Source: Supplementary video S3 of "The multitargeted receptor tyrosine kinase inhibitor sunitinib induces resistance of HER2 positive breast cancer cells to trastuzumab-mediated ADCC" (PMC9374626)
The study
The authors develop an image-based assay of antibody-dependent cell-mediated cytotoxicity (ADCC), in which natural killer (NK) cells engage antibody-coated cancer cells, and use it to screen clinically used compounds for effects on ADCC.

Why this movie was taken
It is the co-culture without test drug, for comparison with the drug-treated one. Human HER2-positive JIMT-1 breast cancer cells (targets) were stained with calcein-AM (green, a live-cell dye). Unstained CD16.176V.NK-92 cells (effectors) were added at two per target cell, with 10 µg/ml of the anti-HER2 antibody trastuzumab. Single panel: green fluorescence over what appears to be a greyscale transmitted-light image. 10x objective, one image every 10 min for 3 h; no clock or scale bar visible.

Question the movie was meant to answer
How do the stained target cells and the unstained cells around them behave over 3 h of co-culture with antibody, in shape, position, contacts and green signal?

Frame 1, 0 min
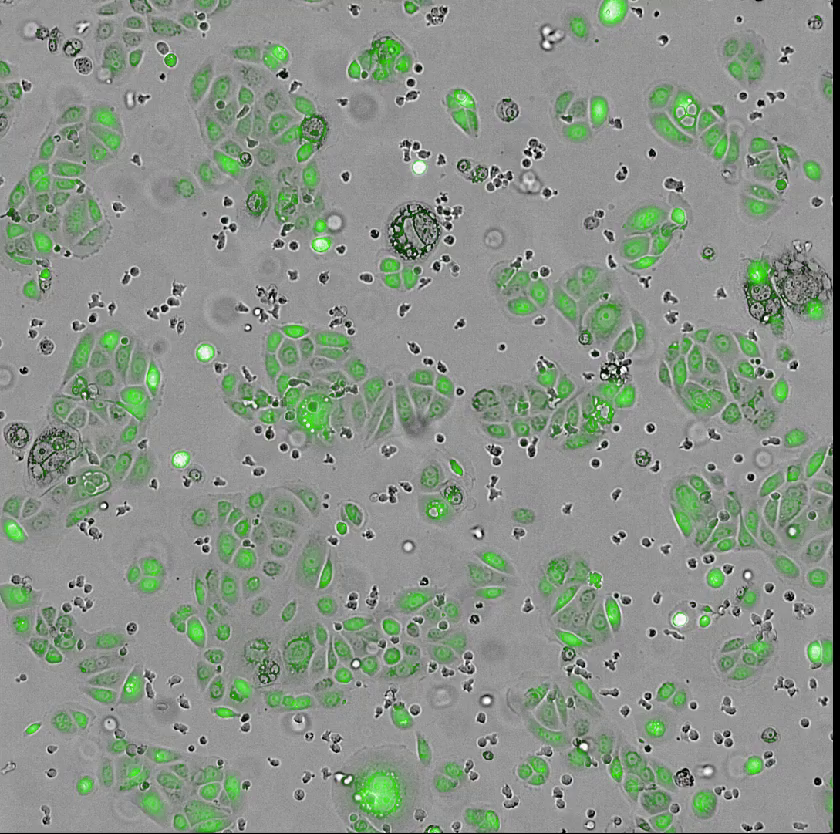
The system pairs HER2-positive JIMT-1 carcinoma cells with NK-92 killers engineered to carry CD16 176V, the high-affinity Fc receptor variant. Trastuzumab bridges them: its Fab arms bind HER2 and its Fc engages CD16. In other work, this signal makes the NK cell adhere, polarise and release perforin and granzymes into the contact. Target esterases convert calcein-AM to calcein, which an intact membrane retains, so abrupt loss from a cell would suggest membrane permeabilisation, though slow leakage and bleaching also dim it. The movie asks how quickly and where such attacks unfold without a test drug.

At this point the targets are largely intact: most JIMT-1 cells lie flat in cohesive epithelial islands, with polygonal or spindle outlines and retained calcein. Their signal already varies, probably through differences in dye loading, esterase activity and cell thickness, so a dim cell is not necessarily a dying one. A few compact, very bright targets are rounded, perhaps mitotic or loosely attached, while some large, vacuolated cells may have been stressed beforehand. The small unstained cells, mostly effectors, sit singly or in little clumps across the cell-free gaps; some already touch or overlie islands. Whether these are productive synapses or chance settling cannot be told from one frame.

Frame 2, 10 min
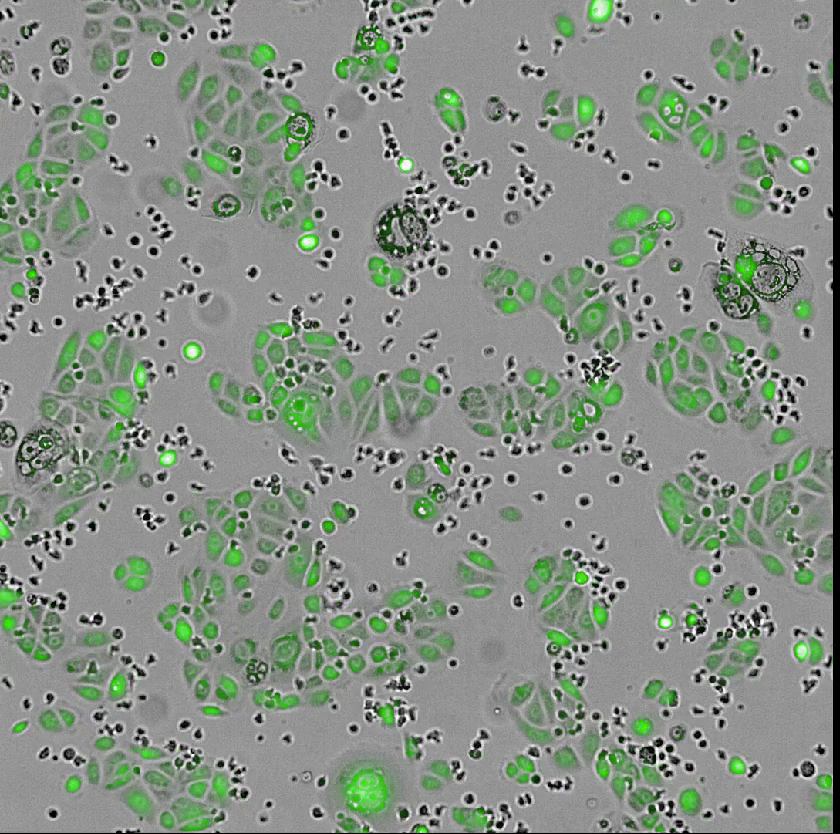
The system is in its recruitment phase: more NK-92 effectors have reached the plane of the targets, but killing has not yet become evident. Small unstained cells are more numerous in the gaps, along island margins and on top of the carcinoma cells. Several now sit together in the middle of one island, and more crowd beside the large vacuolated cell. Much of this rise is probably sedimentation after addition, since ten minutes is short for widespread directed migration. Contact is nevertheless the necessary first step, allowing CD16 to find trastuzumab already bound to HER2.

The effectors look rounder and darker, but a focus change contributes, so this does not show activation. JIMT-1 islands keep their borders and flat polygonal cells, and nearly all retain calcein, including those touched by effectors. Membranes therefore appear largely intact; in other work, individual NK attacks often take tens of minutes from contact to lysis, so a lag is expected.

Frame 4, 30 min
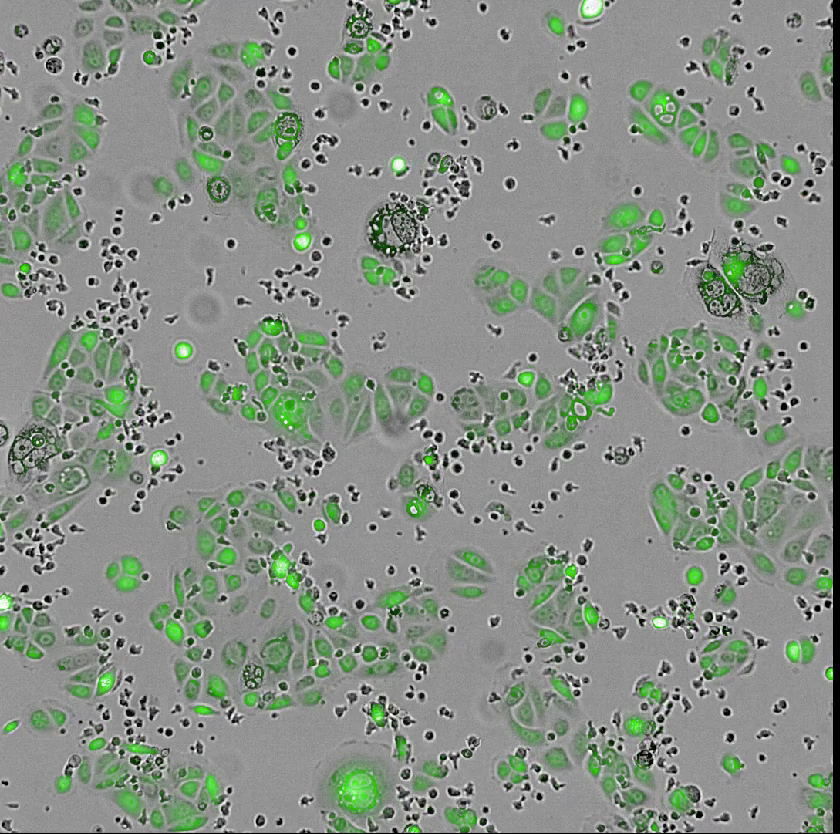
The system has moved from recruitment to its first probable kill, which strikes one cell while most of its island survives. At the effector-lined edge of one island, a spindle-shaped JIMT-1 cell still held bright calcein at 20 min, but by 30 min it is a dark, shrunken remnant with about a third of that signal. Its neighbours keep their dye, so bleaching or slow leakage cannot explain the loss; membrane rupture is likely. A small isolated target is a weaker case: it has lost over half its dye and turned grainy by 20 min, when the nearest effectors lie just short of it, and an effector overlies it only at 30 min. A brief attack between images is possible, but so is earlier damage.

Other targets in contact with effectors have contracted into compact, brighter bodies without losing calcein, notably in the large lower island. Rounding thickens the cell and concentrates the dye, so brightening here probably signals injury that precedes lysis, perhaps through granzyme-driven cytoskeletal collapse. Many effectors now look angular or tailed, suggesting adhesion and crawling. Perforin delivery after CD16 engagement fits this timing, but NK-92 cells can also kill without antibody, and this movie cannot separate the two.

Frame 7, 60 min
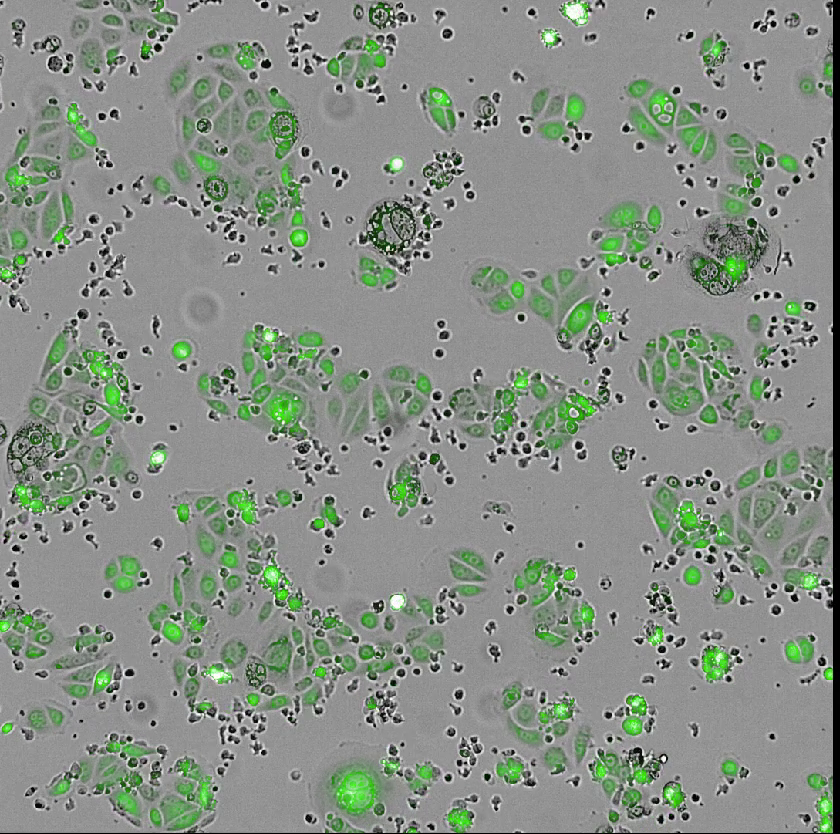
The attack has spread to many sites, and most struck targets now collapse before they lose their membrane barrier. In the large right-hand island, flat JIMT-1 cells at 40 min become a bright, lobed knot by 50 min. A small polygonal island nearby likewise shrinks into one knobbly, effector-studded mass, and a spindle cell beside effectors balls up within about 10 min. Where cells pull inward, gaps open in the islands.

Calcein persists in most of these bodies, so their membranes are still largely sealed. Contraction with blebbing-like lobes fits granzyme entry and caspase-driven actomyosin contraction, with rupture, if it comes, following later; caspase activity is not measured here. The brightening is probably dye packed into a thicker cell.

Effectors gather tightly around many collapsed targets, whereas several sparsely contacted islands and an isolated rounded target barely change. This argues for contact-dependent injury over general culture stress. Some contacted cells remain flat, so touch alone is not enough, or their lag is longer.

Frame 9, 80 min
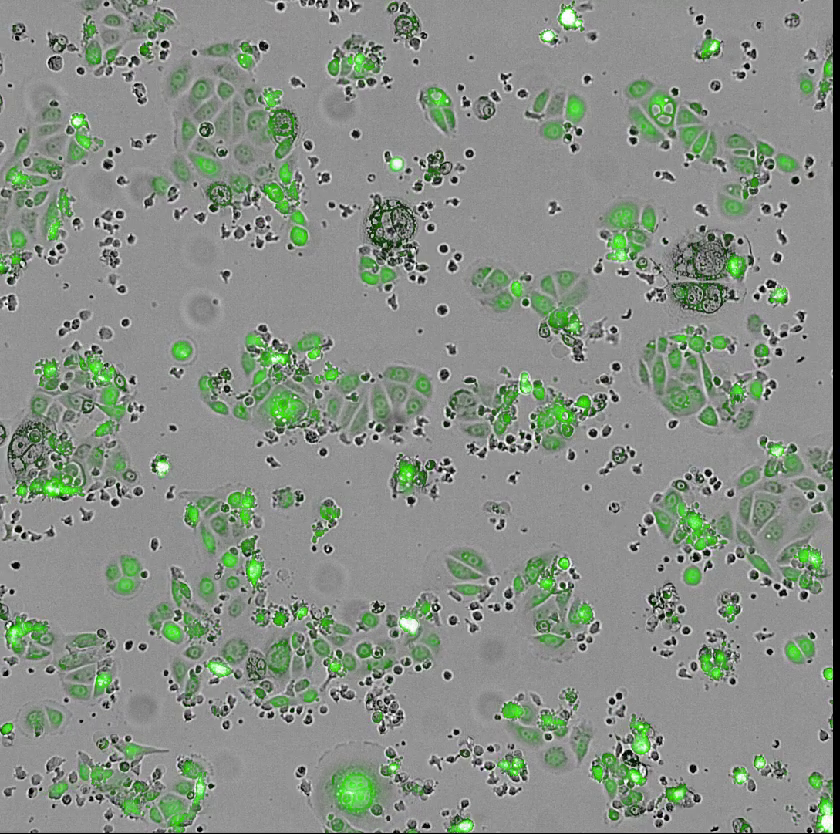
The killing wave is still growing, mostly by new targets collapsing at effector-rich island margins, and one cell now seems to pass from collapse into membrane failure. At the edge of a small upper-right island, a large flat JIMT-1 cell touched by effectors at 60 min becomes bright, lobed and rounded by 70 min. By 80 min it is dimmer, with a pale, dye-poor bubble beside it. That order fits contraction followed by leakage and a swollen bleb, though flattening or a focus shift could contribute to the dimming.

Elsewhere, a small upper island balls up under clustered effectors. The effector-lined island just to the right of the central one draws apart into dye-retaining clumps on either side of a gap already open at 60 min, while the central island loses cells at its upper margin and keeps its right flank flat. Lost cell adhesion and actomyosin contraction would explain the tearing.

The round right-hand island loses its flat cells first along the effector-lined flank, while its core stays spread. Injury thus appears to follow local contact, and sparsely contacted groups still look healthy. Most collapsed bodies retain calcein, so total dye would underestimate damage at this stage.

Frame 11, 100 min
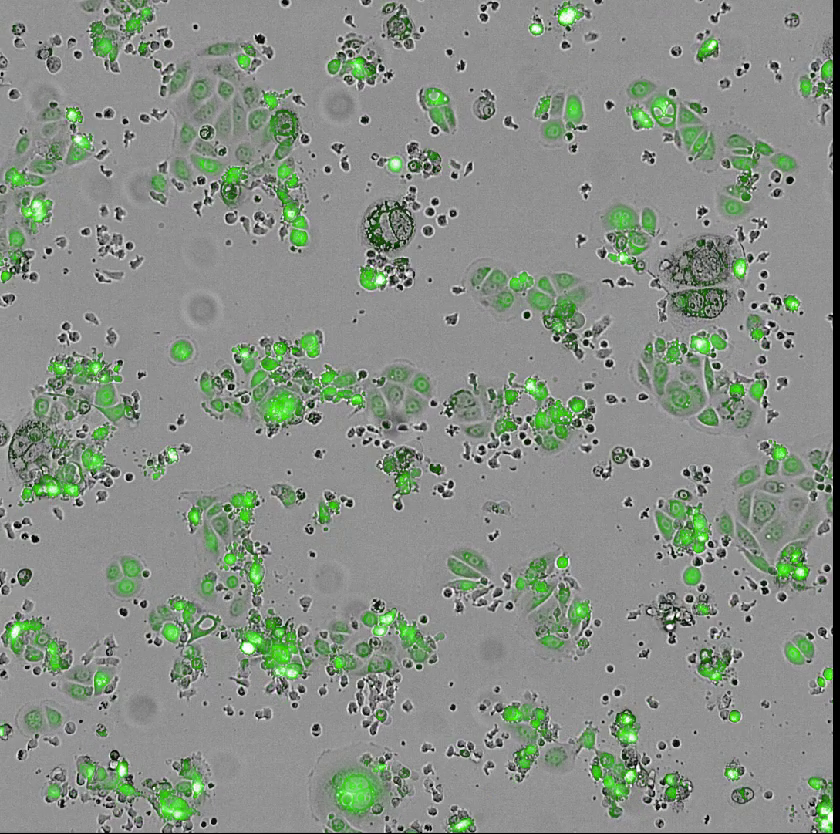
The system has moved from picking off marginal cells to abrupt failure of a whole island section. The middle of the large lower island, still mostly spread at 90 min, contracts by 100 min into a bright, lobed knot of JIMT-1 cells and effectors, opening gaps on both sides. Several neighbours failing within one interval suggests earlier hits reaching a shared endpoint, with still-attached cells perhaps pulled in as contractile tension outran adhesion. In the central island, flat cells bridging the collapsed part to the intact flank likewise become a row of compact bodies.

Some earlier casualties have progressed further. A bright isolated target breaks between 90 and 100 min into small pieces, some retaining calcein, which fits apoptotic fragmentation better than simple lysis. The isolated effector-studded mass below the central islands looks patchily dimmer, but it has also spread out and its summed dye falls by less than a tenth, so loosening and overlying effectors explain it as well as leakage does.

The lone round target and the sparsely contacted trio and pair remain intact, strengthening the case for local injury. The trio has nevertheless lost about a quarter of its dye since the start without changing shape, so slow leakage or bleaching runs in the background and gentle dimming alone is not damage.

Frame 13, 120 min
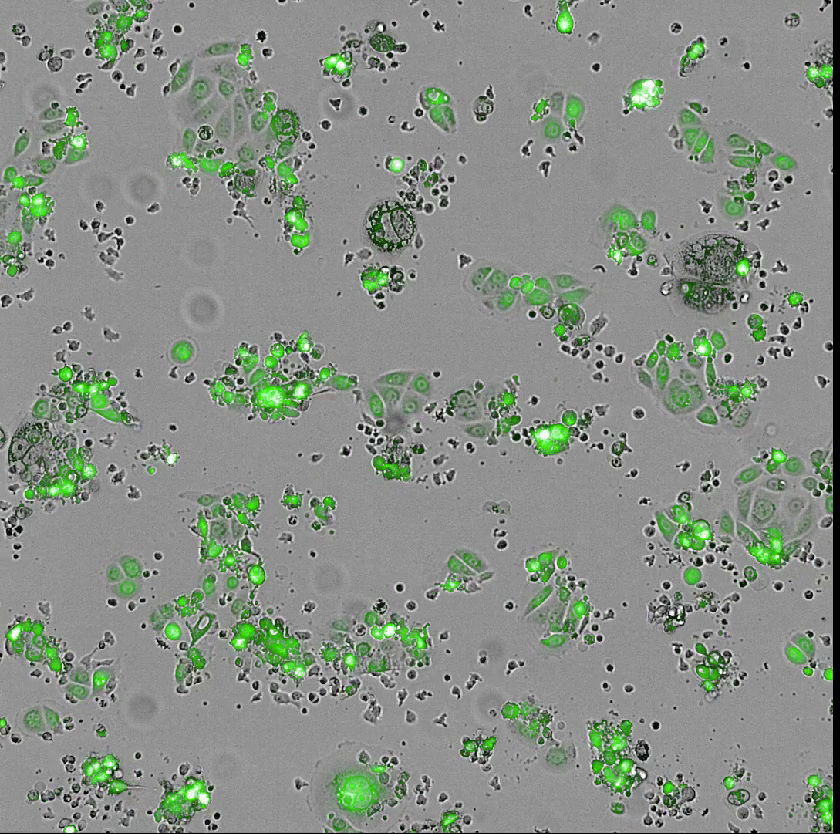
The system is now separating contracted targets from surviving neighbours, and adhesion is failing faster than membranes are. In the upper-right chain, JIMT-1 cells that are still mostly flat at 110 min become one intensely bright ball by 120 min, cut off from neighbours that stay spread. This fits actomyosin contraction pulling cells off each other and the substrate, with dye packed into thicker bodies. The mass beside the central islands compacts more slowly, tightening at both steps. A dye-bearing clump that hung on the flank of a small island near the lower edge at 110 min lies a couple of cell widths away by 120 min, among effectors already waiting in the gap, so it has probably lost its anchorage and drifted.

Selection remains local: in a three-cell group, the effector-lined cell shrinks by 110 min into a small bright body while its two partners remain flat. In the lower island, grainy, dye-poor areas replace some flat cells beside the knot, suggesting a few ruptures, though overlying effectors may contribute. The knot itself looks slightly less intense, but its summed dye holds steady to within about 5%, so its collapsed cells are still largely sealed. The lone round target and the sparsely contacted trio keep their shape.

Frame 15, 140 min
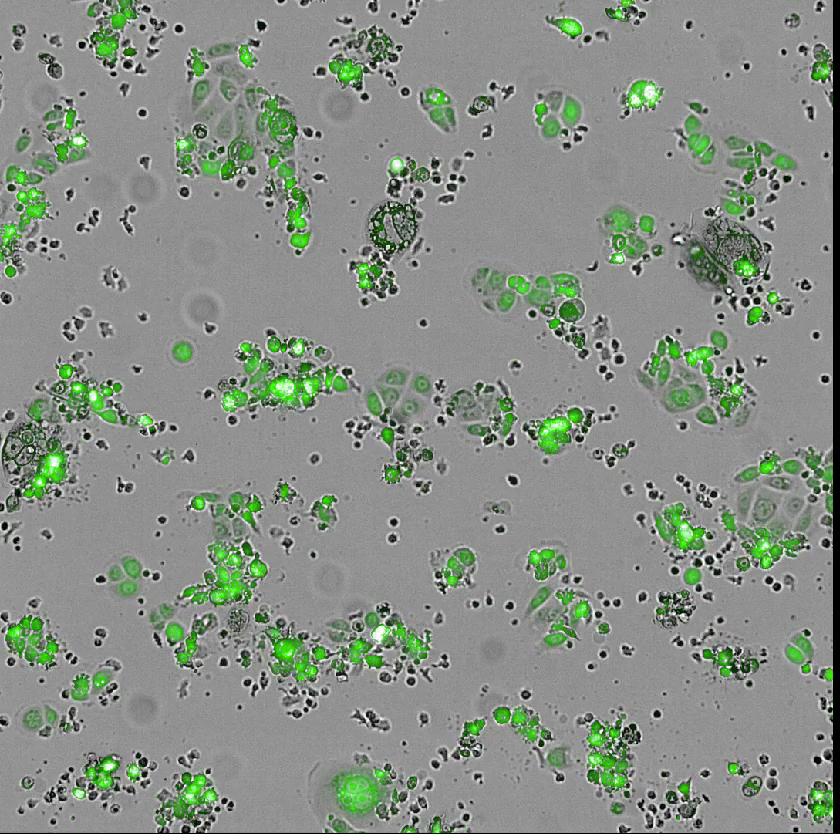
The system is now converting its remaining contacted islands into rounded clumps, while dye loss from earlier casualties stays patchy. In the large lower island, the still-linked column of JIMT-1 cells loosens by 130 min and pulls into one compact, dye-bright mass by 140 min. A grainy, nearly dye-free body is exposed just below as the knot and column pull apart. It is probably the vacuolated cell that lay in this island from the start and was already dye-poor then, so its lack of calcein is not evidence of a new lysis. The small flat pair with effectors along one edge rounds at 130 min and is a tight, effector-studded cluster by 140 min, so collapse there takes about two frames.

Two older clumps loosen, but only one clearly dims. The mass below the central island gives up over 40% of its signal, most of it in the last ten minutes, as it breaks into separate bodies; leakage, fragmentation or overlying effectors could each contribute. The effector-covered mass at the lower right spreads while keeping most of its dye, so loss of cohesion can precede membrane failure.

The trio stays flat despite a few effectors beside it, as does the untouched round target keep its outline. Brief or sparse contact is evidently not enough yet.

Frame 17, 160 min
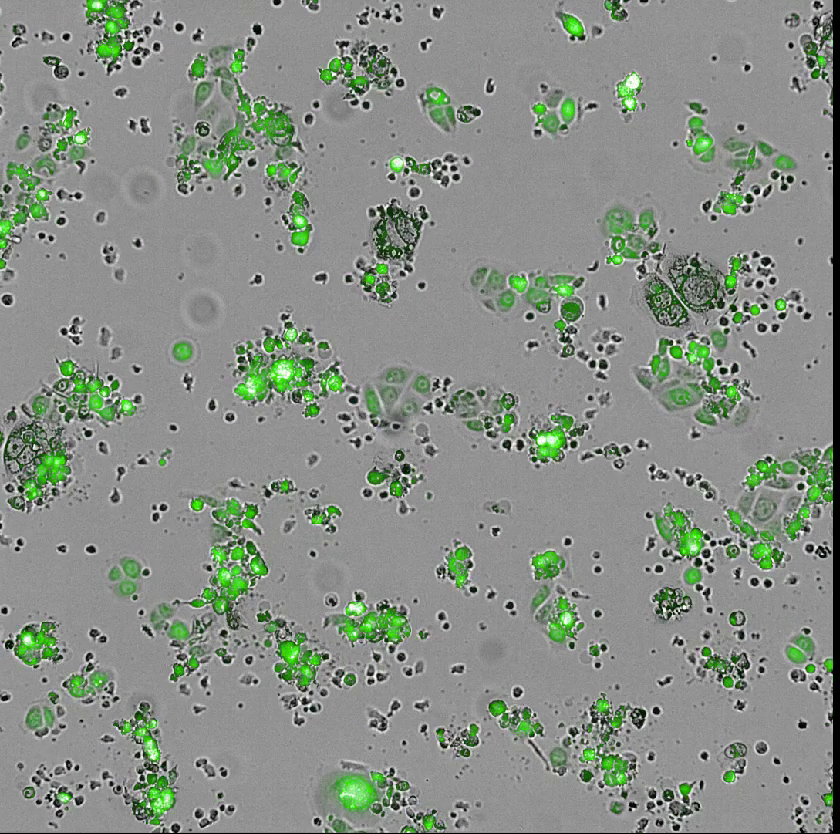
The system is now consolidating its damage: surviving flat margins keep contracting, and loosened casualties detach and regroup. In the small lower-middle island, effector-lined JIMT-1 cells pull into one bright, effector-studded clump by 150 min, leaving little flat tissue beside it by 160 min. The upper-left island retracts more slowly: its lower cells shrink into angular, dye-dense bodies and strands while pale neighbours stay spread, as expected if tension outlasts some attachments. The long lower island splits into two knots. At the lower left, a dye-bearing clump leaves its effectors behind and joins another, probably drifting after losing adhesion.

The large vacuolated cells diverge. The pair on the right spreads with a sharp shared border as a bright body moves off it, so vacuoles and weak calcein were poor signs of impending death there. The upper-central one shrinks and becomes ragged among effectors, suggesting injury. The sparsely contacted trio and lone round target still persist.

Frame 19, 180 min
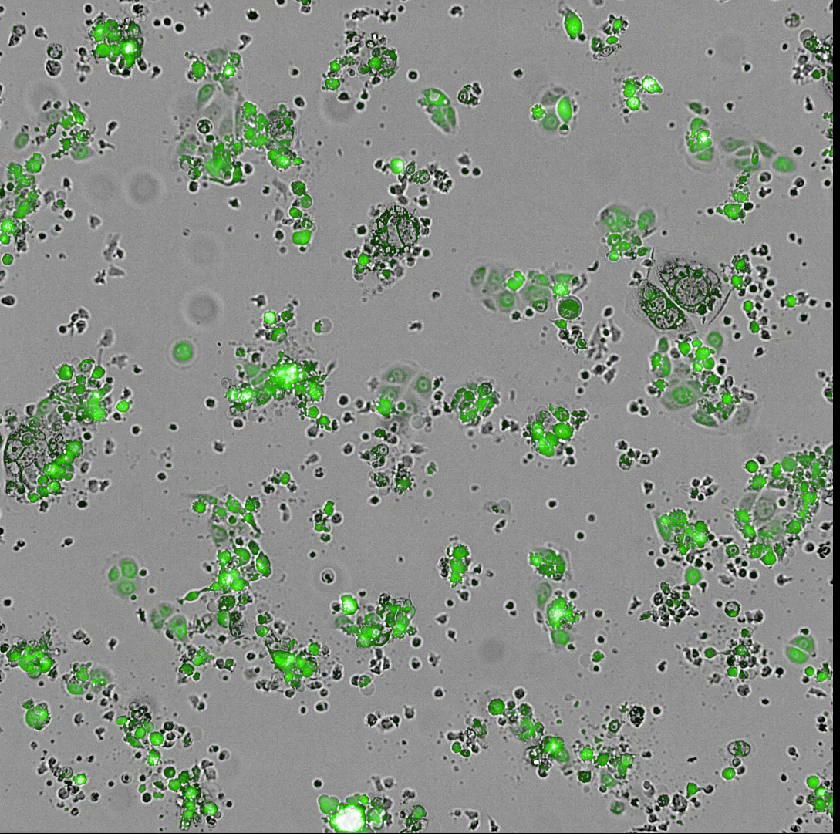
The system is still recruiting new targets into collapse at three hours, so killing has not run out of responsive cells. The broad cell at the lower edge, probably multinucleate since several nucleus-like outlines show in its centre, had brightened and lost those outlines by 160 min with effectors packed against one flank. Its thin skirt is gone by 170 min and the cell is an intensely bright, blebbed body, still dye-filled at 180 min: abrupt contraction with its membrane barrier apparently held. The intact flank of the central island, flat until 170 min, breaks its border by 180 min as one cell shrinks into a bright body, and the pale group beside it compacts under effectors.

Older casualties disperse. The bright clump to the right of the central island loosens into dimmer, separate bodies, the large clump at the lower right scatters into loose bodies and fragments with less dye, and a nearly dye-free mass nearby spreads apart, probably as remnants lose cohesion and effectors move off.

A lower-left pair rounds up while holding its dye, after a few effectors had gathered along its edge over the preceding half hour, so even a modest number of contacts may suffice. The trio and lone round target survive. Overall, contraction and detachment outpace calcein loss; without antibody-free or effector-free controls, the movie cannot assign all this damage to ADCC.

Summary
Trastuzumab can bridge HER2 on JIMT-1 carcinoma cells to CD16 on NK-92 effectors, which then probably kill through local contact. Over 3 h the culture changes from flat, cohesive, calcein-retaining islands to effector-studded clumps with a minority of survivors. Effectors settle onto and around targets by 10 min, and the first probable lysis appears by 30 min as one effector-lined cell loses its dye beside dye-retaining neighbours. From 40 to 80 min most struck cells instead contract into bright, lobed bodies, first at effector-lined margins. Whole island sections fail by 100 min, and balled-up cells pull free of spread neighbours by 120 min. Some older clumps loosen, dim and scatter between 140 and 180 min, while new collapses continue to the end. Contraction with retained calcein, then patchy leakage, fits granzyme-driven apoptosis with late membrane failure, but no death-pathway marker was used. Sparsely contacted groups, including one trio, remain largely flat, which argues against uniform culture stress; the trio still loses about 40% of its dye, so slow leakage or bleaching underlies part of the dimming elsewhere.

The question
The movie answers the descriptive question clearly. Targets begin flat, joined and filled with dye (0 min), and most remain so as effectors gather at 30 min. By 100 min many are rounded and lobed, and islands are torn by gaps; by 140 and 180 min most contacted islands are compact clumps, some drifting. Effectors change from scattered cells to dense collars around damaged targets. Calcein usually brightens as cells contract and disappears abruptly from only a minority: dye-covered area shrinks by more than a third, while total displayed dye falls only about a fifth. Shape therefore reports the attack better than total dye. In the companion movie with sunitinib, dye also fades, but most islands stay flat through 3 h although effectors touch them, so collapse is not an inevitable result of imaging and co-culture. The cause is answered only partly: contact-dependent injury is well supported, but without antibody-free or effector-free controls, ADCC cannot be separated from NK-92's antibody-independent killing.

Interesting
First, the very large, probably multinucleate cell at the lower edge keeps a spread body beside effectors through 150 min, brightens at 160, then collapses by 170. Large cells may need more accumulated hits, or better repair their membranes. Confidence is low, from one cell; track hits per target with a calcium or granzyme reporter against cell size and HER2 level.

Second, large vacuolated, calcein-poor cells diverge: the right-hand pair is well spread at 180 min, while the upper-central one becomes ragged. They may be polyploid or have engulfed neighbours, with low HER2 or altered death signalling. Their persistence is clear, the cause a guess; stain nuclei, HER2 and lysosomes.

Third, effectors accumulate around collapsed targets. Contacted effectors may recruit others by chemokines, fail to detach from dying cells, or simply be gathered as islands contract. Clustering is certain, recruitment uncertain; track labelled effectors at one-minute intervals, with chemokine-receptor, caspase or CD16-shedding inhibitors, since blocking target caspases prolongs NK contact and CD16 shedding promotes detachment in other systems (PMC6122987).

